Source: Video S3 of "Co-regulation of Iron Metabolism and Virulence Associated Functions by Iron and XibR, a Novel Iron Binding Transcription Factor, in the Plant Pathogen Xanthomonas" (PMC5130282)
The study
The authors work on the plant-pathogenic bacterium Xanthomonas campestris pv. campestris and ask how iron availability and a transcription regulator, XibR, relate to iron metabolism and virulence-associated functions, including motility.

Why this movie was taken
It is one of three live recordings of the wild-type strain Xcc 8004 under different iron conditions (rich PS medium; PS with an iron chelator; PS with chelator plus added iron). This one is chelator plus iron: PS + 100 µM 2,2′-dipyridyl + 100 µM FeSO4. Cells were grown to mid-exponential phase, stained for 10 min with Syto9 (green fluorescent stain marking the bacteria) and placed in a glass-bottom chamber in medium with 0.3% agar. Single panel, epifluorescence, 100X oil objective. The caption gives a 300 ms frame interval and 4 min total recording, which do not agree with the file's 250 frames, so real timing is uncertain. No clock or scale bar is visible in the frames supplied. The authors tracked single cells manually in such movies to measure velocity.

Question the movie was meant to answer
How do individual wild-type bacteria move, if at all, in this medium, for comparison with the other two iron conditions?

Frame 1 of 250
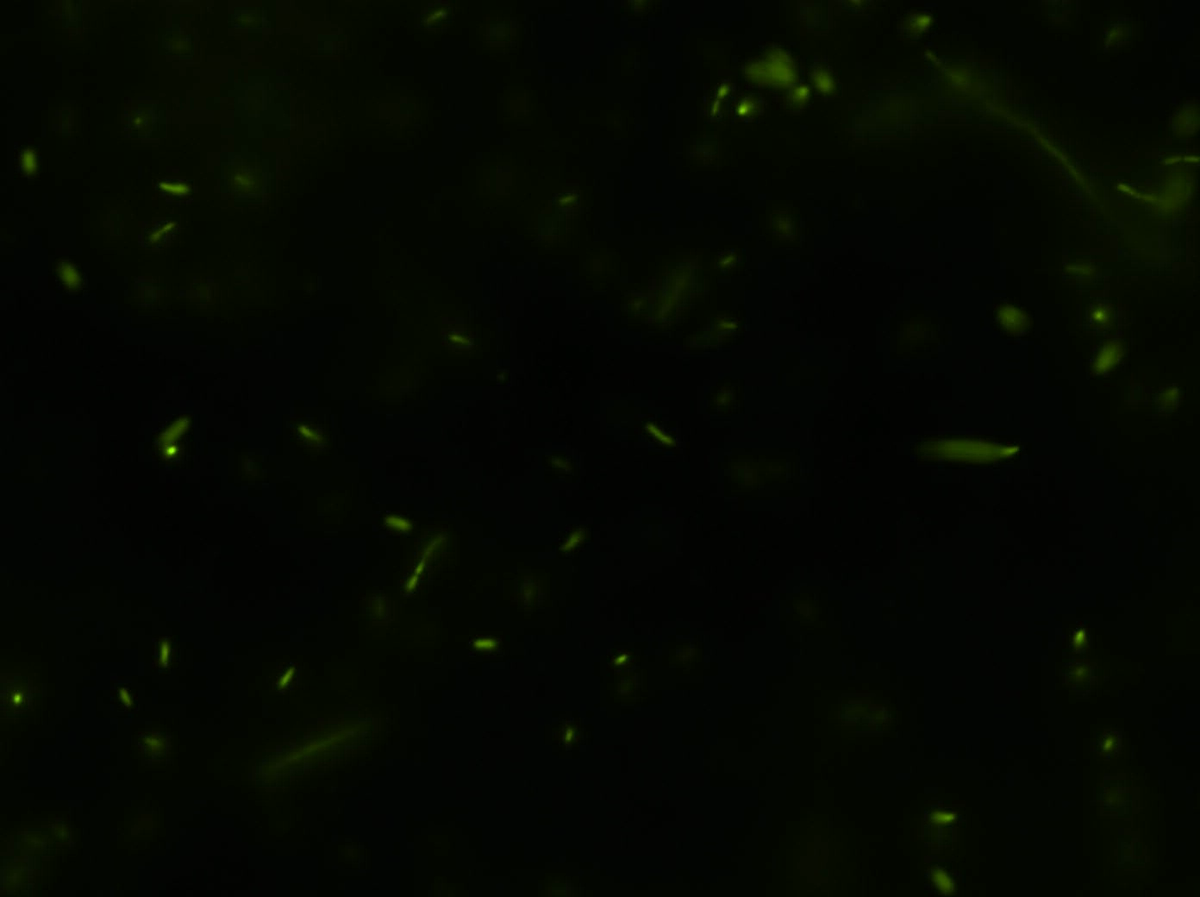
The system is a population of wild-type Xanthomonas campestris pv. campestris, the crucifer black rot pathogen. Each cell is a short rod that normally swims with a single polar flagellum (PMC7029496), a rotary motor driven by ion flow across the membrane. In 0.3% agar, cells can swim through fluid-filled pores but may be trapped or turned by the gel. Syto9 binds nucleic acid, so it shows cell bodies, not flagella, and does not by itself show which cells are active.

Dipyridyl chelates ferrous iron. With roughly three dipyridyls per iron in the full complex, equal molar FeSO4 should leave iron available, so this condition tests whether any chelator effect on motility comes from iron loss.

The population now looks mixed. Many cells are compact, sharp rods lying in all directions, so they moved little during this exposure. Others are soft ovals, probably cells at other depths, and a few sit in a clump. Several bodies far exceed a normal rod's length, one gently curved and one a broad smear ending in a sharp tip. They are probably filamentous cells or chains lying partly out of focus, since the short rods around them show no matching smear. Tracks of cells swimming during the exposure are the alternative; whether these bodies stay put will decide.

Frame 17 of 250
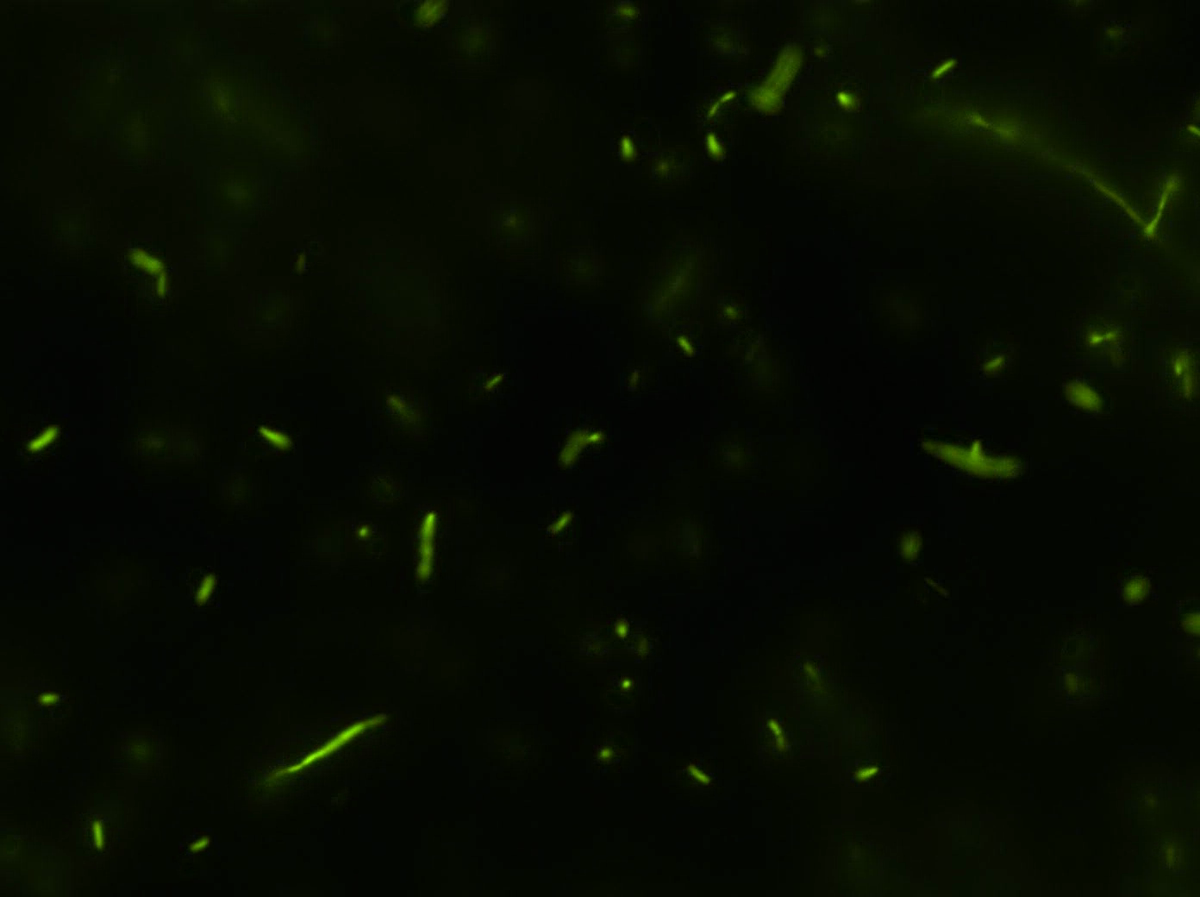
The short rods are wandering, most simply by thermal motion. From one frame to the next a typical rod shifts only about a third of its length and turns, and successive steps keep no common direction. The rods I can trace end within about three body lengths of where they began. They move independently and the population has no net drift, so bulk flow is not carrying them. Directed swimming would give steps that hold a heading; none stands out, although slow or intermittent propulsion remains possible. The rods stay sharp, so each moves little during an exposure.

The long bodies persist as objects and are probably filamentous cells or chains. One came into focus near its original position, another slowly turned upright, and the thin thread met a shorter strand at a sharp angle. Their size increases drag, and the gel may hold some of them.

More sharp rods are in view than at the start, probably through a change in depth or focus rather than growth. A short rod now lies against the broad body, perhaps a chance encounter. Available iron has not produced obvious swimming in these cells, but only comparison with the other conditions could test an iron effect.

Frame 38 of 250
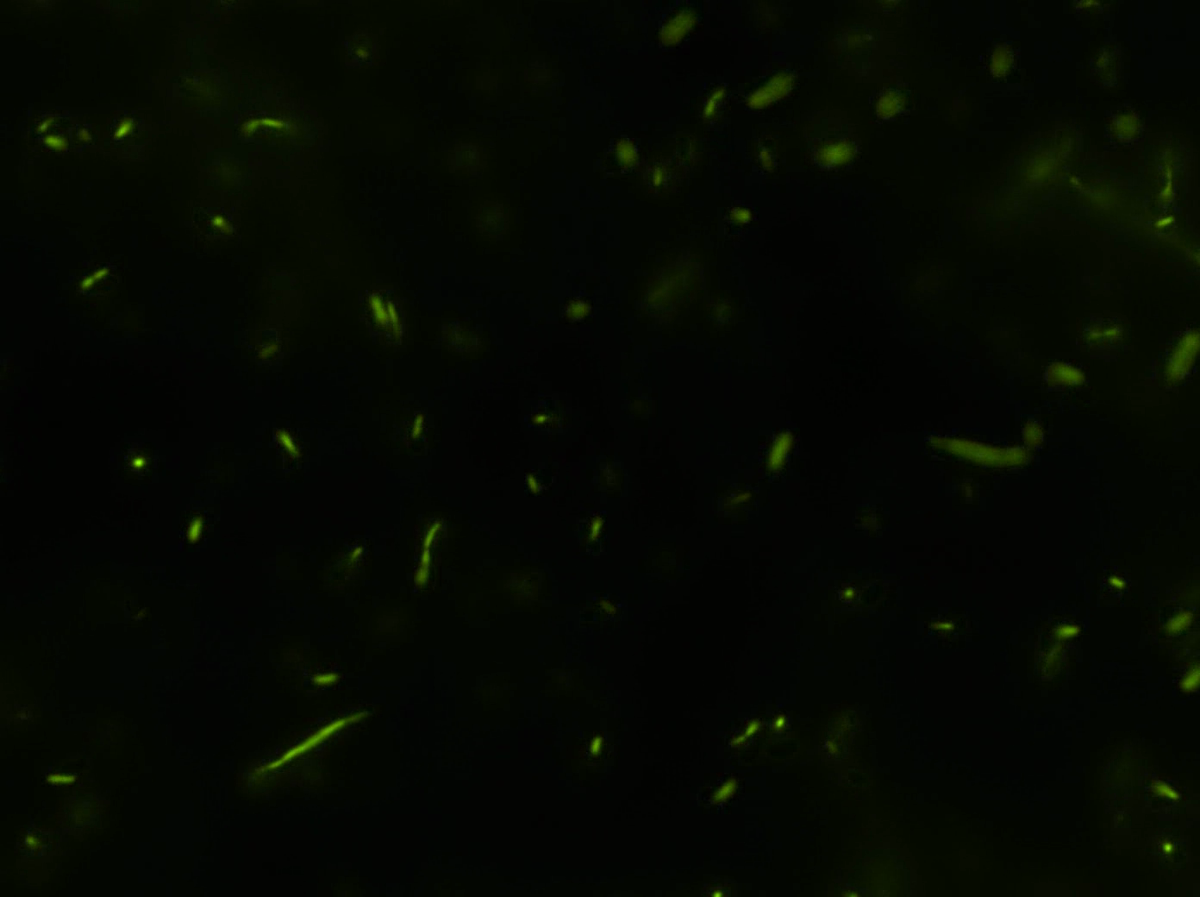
The population keeps wandering. In the open space below the broad body, short rods move in irregular steps of about a third of a body length that keep no direction. Rods seem to replace one another mainly because they turn, slip in and out of focus and accumulate random steps. A slow propelled component cannot be excluded.

Some short rods stay close to where they started. One appeared beside this region, then stayed nearby for several samples, mostly turning upright. The soft oval next to the broad body swings through many angles with little travel. Free thermal rotation is enough to explain this, though caging in agar pores is possible. In the left part of the field, another short rod comes into focus and wanders over about a body length, turning through many angles and at times pointing end-on, so it is not yet held.

A small cell appears near the broad body throughout, moving from its middle to its end. If it is one cell, that suggests lasting contact or shared confinement rather than a brief encounter. The long filament only rocks and drifts slightly. The upright body now looks kinked into segments, and a nearby-stationary doublet lies end to end, supporting chains or unseparated daughters for some elongated forms.

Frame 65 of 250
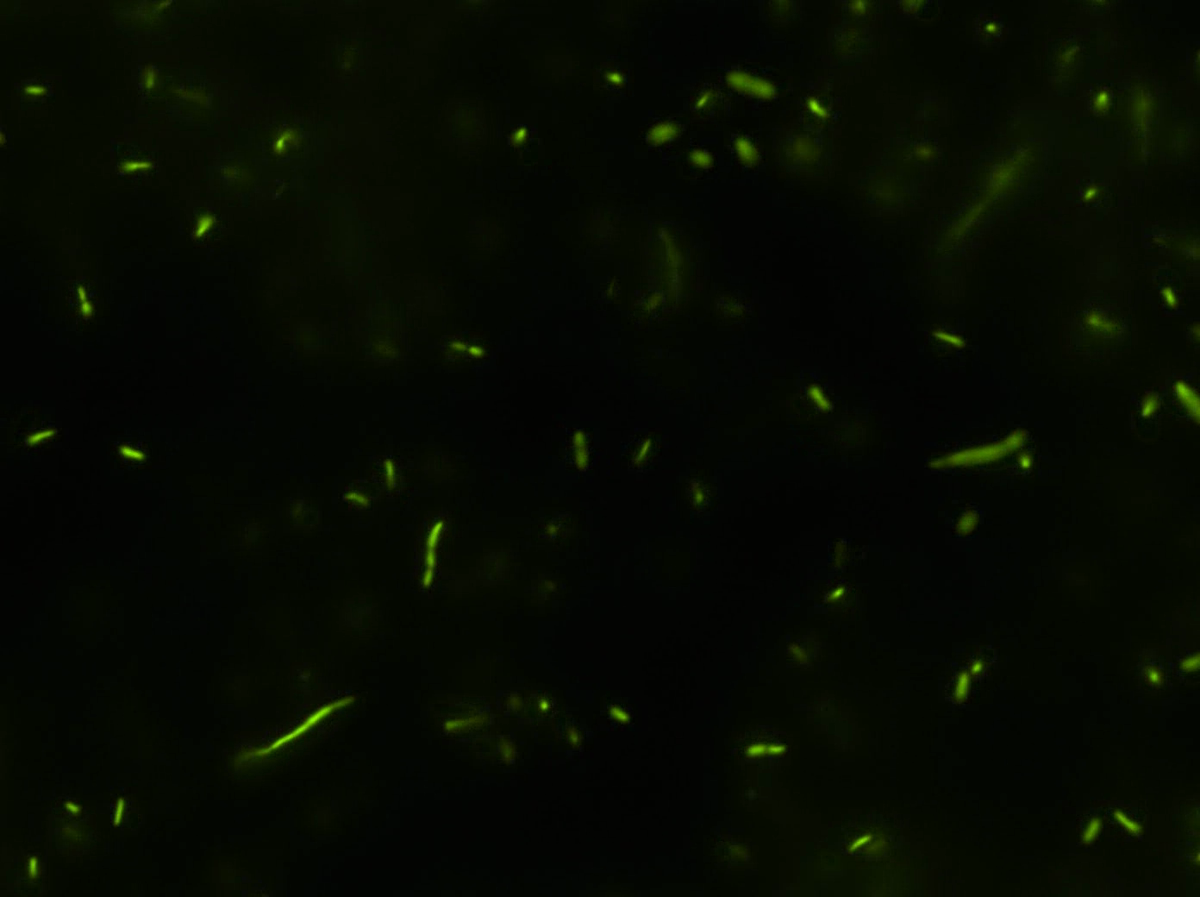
One short rod becomes attached. The rod wandering in the left part of the field shrinks to a bright point, probably seen end-on, then lies flat at about frame 39 and stops travelling. From about frame 44 its centre keeps to within a few percent of a body length, while its long axis still swings back and forth through about 50 degrees. A cell held at one point on glass or gel would do this, and confined Brownian motion of this kind is known for bacteria adhering to glass through reversible tethers (PMC5491521). It makes no full turns, so a freely spinning flagellar tether is less likely.

The other short rods keep wandering in small, undirected steps. The plump rod beyond the broad body swings through a large angle with little travel, and another lingers near the broad body's far end while repeatedly turning; thermal turning is enough for both, though loose caging is possible.

The broad body rocks and its end bends upward, while small cells recur close by, though I cannot confirm they are the same individuals, which weakens my lasting-contact idea. The long filament flexes and drifts only slightly. A faint long body sharpens as the nearby thread fades, so long forms also shift in depth. No cell visibly divides.

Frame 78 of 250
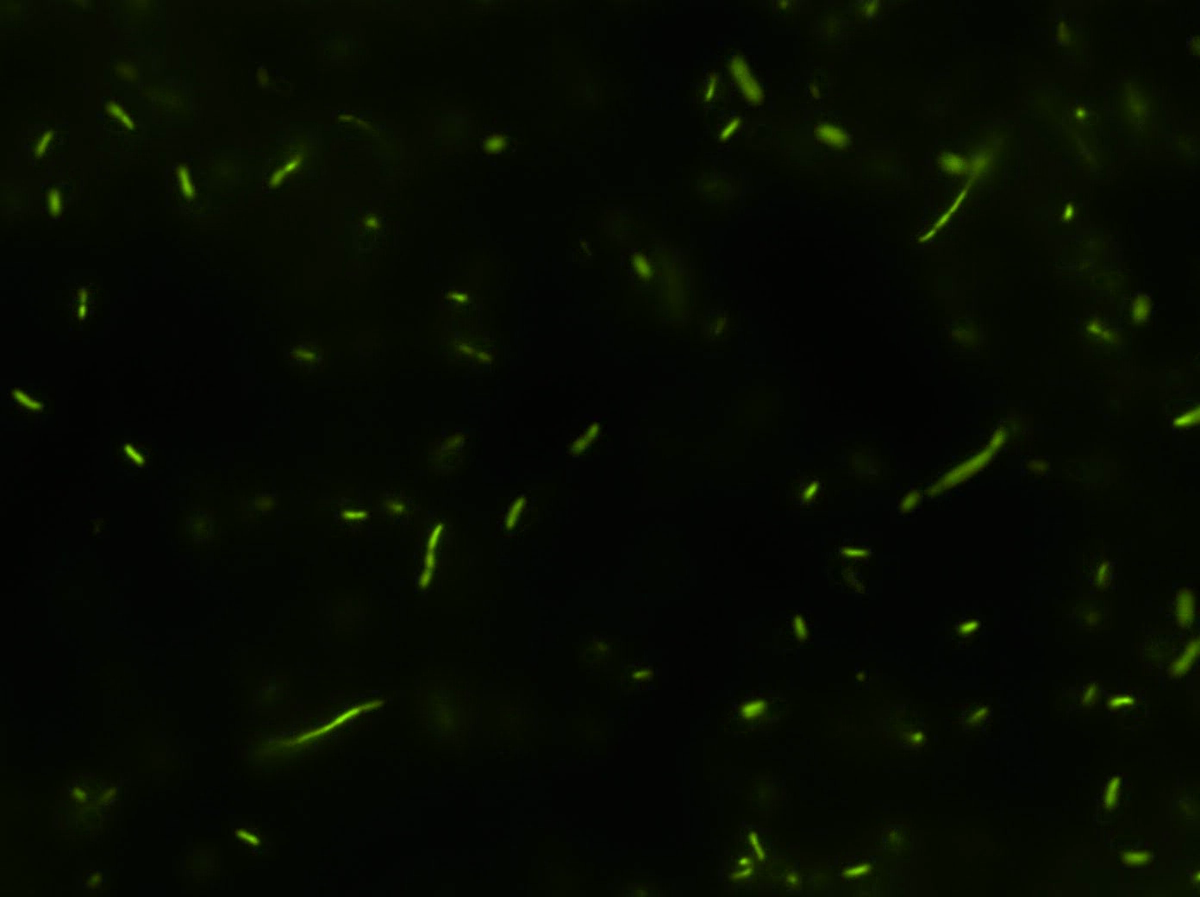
Most short rods are wandering and turning rather than swimming. Several near the broad body can be followed: a plump rod below it turns from upright to flat while shifting little, and a small cell drifts from below the body to its lower tip. Steps well under a body length, with no kept heading and no straight run, are what thermal motion gives a cell this small. Cells that seem to vanish mostly tumble end-on or change depth. Weak flagellar propulsion remains possible, and a speed would need a reliable interval.

The long filament creeps only slightly, as drag slows larger objects. Drag alone does not explain the upright, kinked body: it is shorter than the broad body yet stays in place while the broad body tilts steeply, so it is probably attached or confined.

The faint long body sharpens into a thin thread, and the broad body's end narrows too, so their width is partly defocus. The left rod keeps swinging about one spot, so it is held there but not rigidly.

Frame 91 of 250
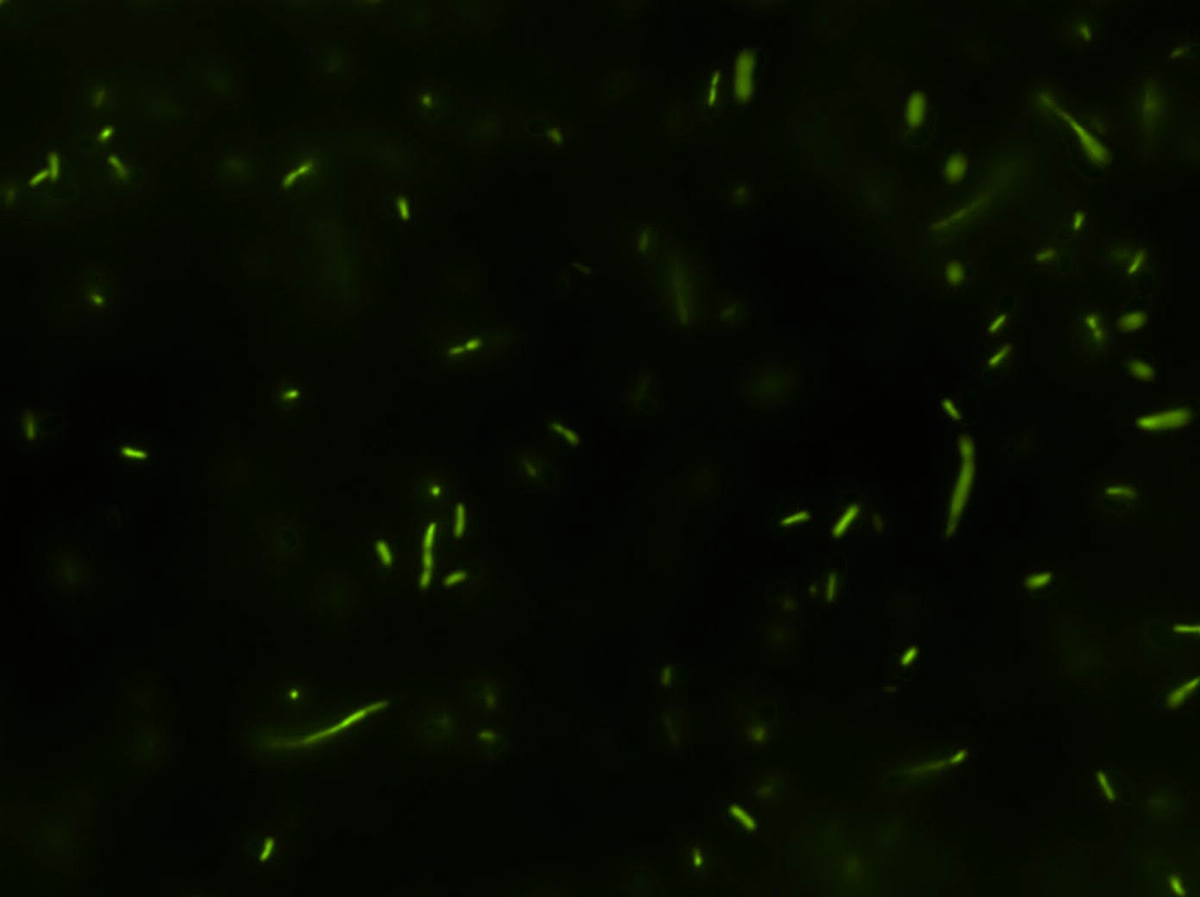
Several short rods can now be followed, and they behave like cells carried mainly by thermal motion: they turn continually and take small, irregular steps. One below the broad body wanders a few body lengths from its start, while two near the upright, kinked body edge toward it, from opposite sides, in different directions, so shared flow is unlikely. None makes a clear fast, straight run. This supports the wandering reading, though a fast swimmer would be hardest to follow and slow flagellar propulsion remains possible.

The small cell at the broad body's lower tip leaves early, so that contact was transient. The broad body itself steepens late, and a narrowing near its upper end hints at a chain or incomplete separation, unproven without a membrane marker.

A faint long form near the thread sharpens as the thread blurs. Lower down, a small spot lengthens into a body with a blurred tail and then lingers, probably an elongated cell tilting into view, so some apparent short cells may be longer ones seen end-on.

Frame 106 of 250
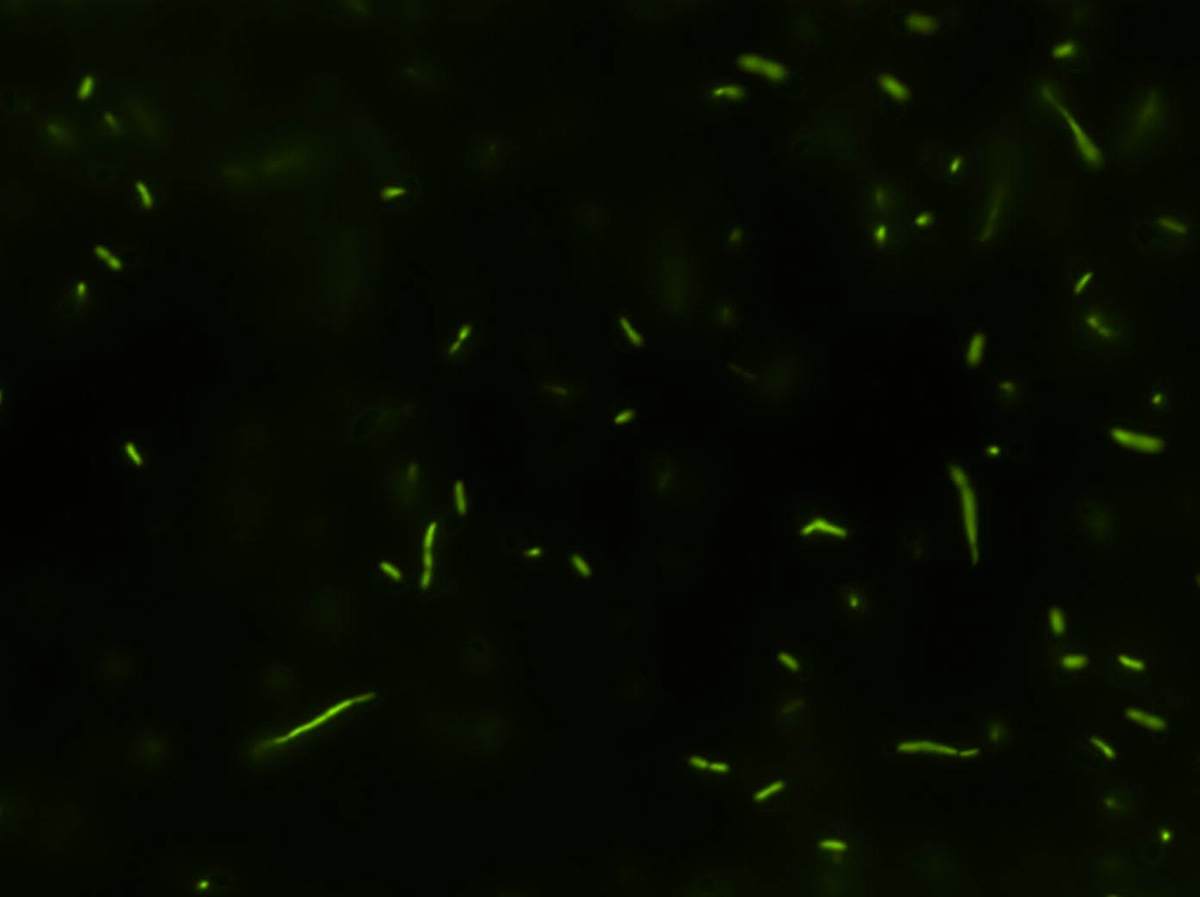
The short rods still behave as passively wandering cells: they turn and drift in small, irregular steps, and I see no sustained straight run. Two rods beside the broad body drift together into a V, then lie almost parallel. The smaller partner dims as it tips or dips out of focus but stays alongside, then sharpens again, and the two now make a shallow bent form. The same pair has therefore kept company since about frame 95, by weak adhesion, confinement in one pore or slow separation, as their angle keeps changing.

The tilted elongated cell levels into focus while staying in place, confirming that its blurred tail was real cell length. Its narrow end segment looks separated by a constriction, so it may be a chain, or a small cell touching its tip. Elsewhere a two-lobed cell swings as one unit, as expected for unseparated daughters. The broad body slowly turns past upright, while the kinked body holds its place and angle, suggesting that it is attached or confined. The flat-lying rod on the left again pivots without travelling, consistent with attachment at one point.

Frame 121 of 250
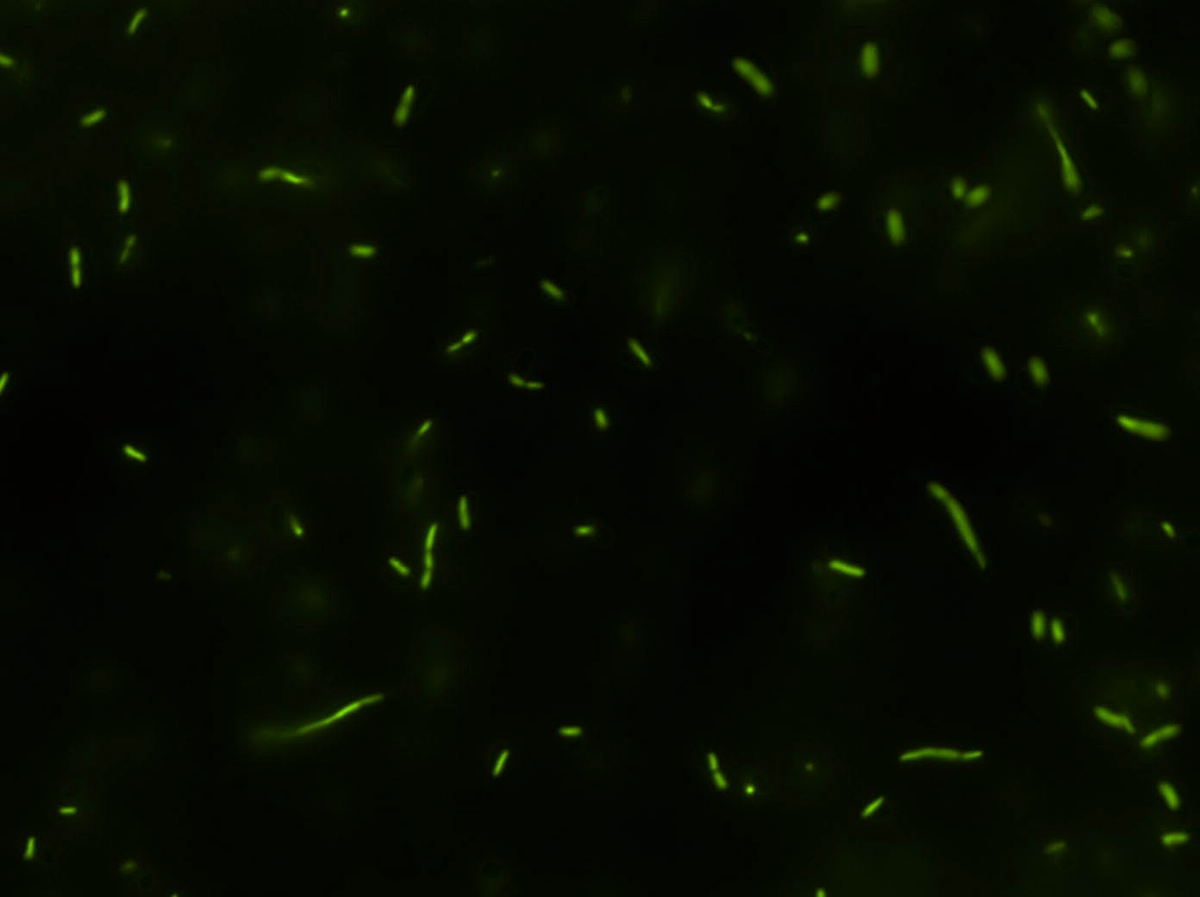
The short rods still wander passively, and their meetings prove brief. The bent form left of the broad body was two cells, as it opens into a T, then two separate rods that keep turning beside each other until one fades out of focus. They therefore did not bind firmly. Below the broad body, two other rods come close and end side by side, probably another chance encounter. I see no sustained straight run, although the sampling could miss a short one.

Real links behave differently. The elongated cell keeps its narrow end segment throughout while the joint flexes slightly, which favours an unseparated daughter or chain over my alternative of a small cell touching its tip. The two-lobed cell likewise swings from flat to upright as one unit.

The broad body rotates slowly onward while the kinked body stays fixed. In the upper left, a diffuse long form sharpens into a bent cell, probably by tilting or drifting into the focal plane. The pivoting rod on the left turns again without leaving its spot, still suggesting a single-point tether.

